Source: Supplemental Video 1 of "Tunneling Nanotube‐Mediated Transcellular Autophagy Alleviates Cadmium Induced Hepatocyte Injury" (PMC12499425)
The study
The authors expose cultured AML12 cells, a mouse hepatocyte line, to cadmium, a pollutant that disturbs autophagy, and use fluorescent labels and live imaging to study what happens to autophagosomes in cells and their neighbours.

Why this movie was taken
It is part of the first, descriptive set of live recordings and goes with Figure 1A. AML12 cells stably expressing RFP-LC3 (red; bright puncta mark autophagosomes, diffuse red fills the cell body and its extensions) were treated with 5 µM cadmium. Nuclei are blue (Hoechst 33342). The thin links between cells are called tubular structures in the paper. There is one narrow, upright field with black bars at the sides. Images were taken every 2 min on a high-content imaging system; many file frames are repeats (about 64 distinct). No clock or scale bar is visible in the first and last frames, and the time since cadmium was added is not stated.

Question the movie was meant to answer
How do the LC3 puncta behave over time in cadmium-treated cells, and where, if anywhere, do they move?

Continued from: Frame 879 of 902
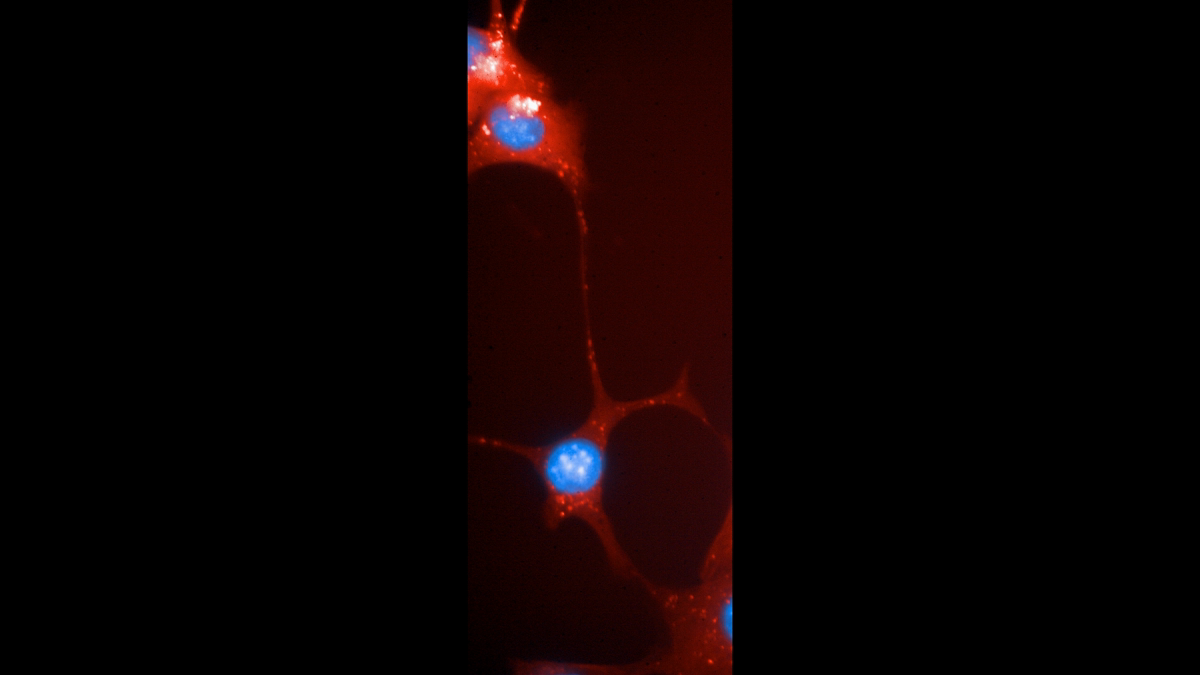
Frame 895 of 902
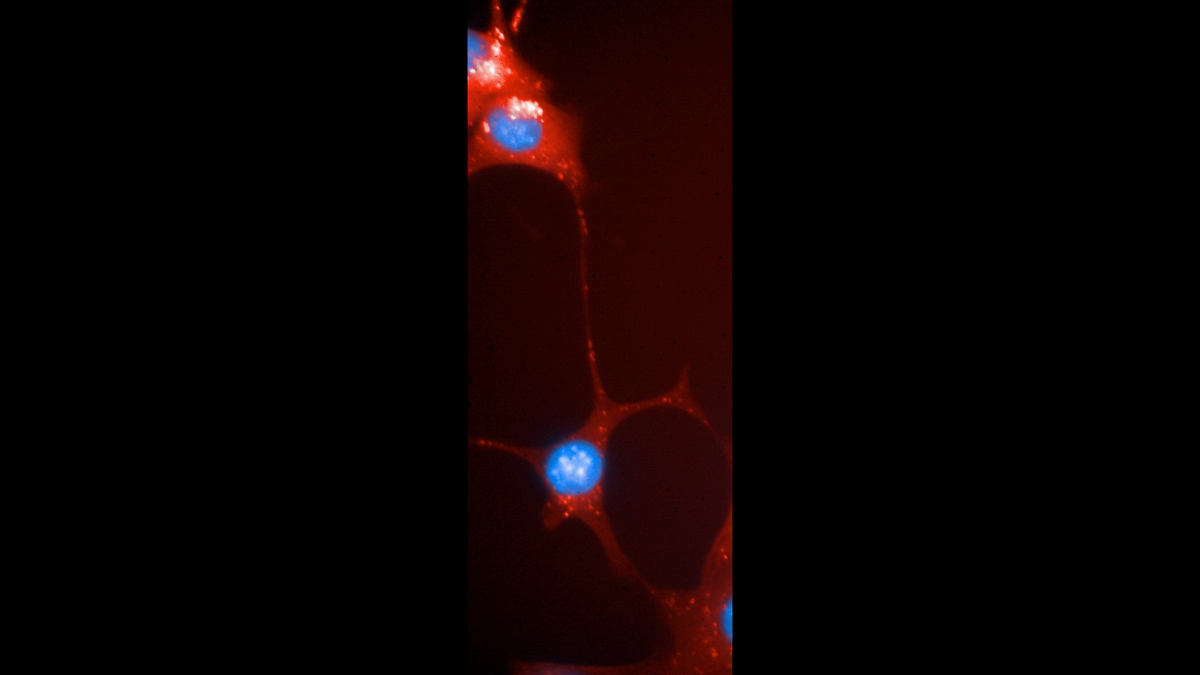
LC3 traffic in the link pauses again over what is probably a single 2-minute step. After allowing for shared drift, the puncta in its upper half keep their spacing and those near the base barely move. A small punctum at the neck, where the link enters the upper cell, is no longer distinct; it may have joined the puncta in the corner just inside or left focus. Those corner puncta stay put, so arriving cargo is still not being drawn quickly toward the nucleus.

The upper cell instead rearranges its perinuclear pool. The outer beads shift down along the nuclear shoulder, and a small punctum there closes in on them, consistent with dynein-driven clustering. The far-side pair again looks like one elongated body, nearer the nucleus, but its earlier separations argue against fusion. The load stays bright, with no sign of clearance.

The central cell's short lower process rounds into a bulb, probably through local retraction.

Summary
RFP-LC3 fills the cytoplasm of these cadmium-exposed hepatocytes and concentrates on autophagosomes, which motors can move along processes. The file holds 61 distinct images, so the movie lasts about two hours at 2 min per image. The upper cell keeps a large perinuclear pool throughout. Some of its puncta stray outward and return, and the pool compacts against an increasingly indented nucleus. The central cell has a smaller load. In the link between them, puncta move intermittently toward the upper cell from the first 10 minutes, in runs of about half to one nuclear diameter or more separated by stalls; one near the base backs toward the central cell at about 20–30 minutes before advancing again. They gather where the link meets the upper cell's protrusion. Further puncta set off from near the central cell's base at about 34, 72 and 88 minutes. Between about 90 and 108 minutes the upper cell retracts the protrusion, bringing its puncta into the corner of the cell body, where they linger to the end. Stepwise runs and the reversal suggest motors, while retraction and stretching also displace cargo. Clearance and fusion were not demonstrated; the pool's bright area shrinks by about half, but compaction, overlap and bleaching could explain that.

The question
The movie answers partly. LC3 puncta cluster and rearrange around nuclei, and some move along the tubular structure, with net travel toward the upper cell (frames 1–145, 265–385, 385–505, 519–639, 639–759 and 759–879). One punctum goes the other way for a while (frames 145–219), other puncta stay still, and frames 505–519 and 879–895 show pauses. Puncta also occur in the central cell's lateral and lower processes. Loading from the central cell is best supported at frames 519–639, and arrival in the upper cell's body at frames 639–759. No single punctum is followed from one cell body to the other, so transfer is likely but unproven. In squamous carcinoma cells, LC3-positive vesicles do move in one direction through tunnelling nanotubes (PMC5400557). Without an untreated control, the movie cannot attribute this behaviour to cadmium.

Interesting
First, visible net traffic runs from the lightly loaded central cell toward the heavily loaded upper one, with one brief reversal. This could reflect microtubule polarity in the link rather than relief of the fuller cell. I am fairly sure of the net direction, but not the cause. Label growing microtubule ends with EB3, inhibit dynein or kinesin, and photoconvert LC3 in one cell.

Second, both nuclei turn, and nearby LC3 puncta partly turn with them. The central nucleus rotates roughly 60 degrees over frames 145–265 while the bright punctum beneath it swings the same way. The upper nucleus tilts by roughly 70 degrees after frame 265, the LC3 pool shifts the same way, mostly before frame 540, and the nucleus becomes indented beside it (frames 519–895). Motors linking nucleus, centrosome and organelles could turn them together, and the pool or centrosomal region may press on the upper nucleus; cell-shape change could also do both. The rotation and indentation are clear; their causes are uncertain. Image lamin, centrosome and lysosomes in three dimensions, then inhibit dynein.

Third, the upper cell group's separate lower-left process thins to a thread and breaks at about 92 minutes (frame 685), leaving an isolated remnant that stays in place and dims. It may be retraction that left membrane carrying RFP-LC3 behind, though an unseen thin connection could remain. My confidence is moderate. A membrane dye, a migrasome marker such as TSPAN4 and z-stacks would test it.

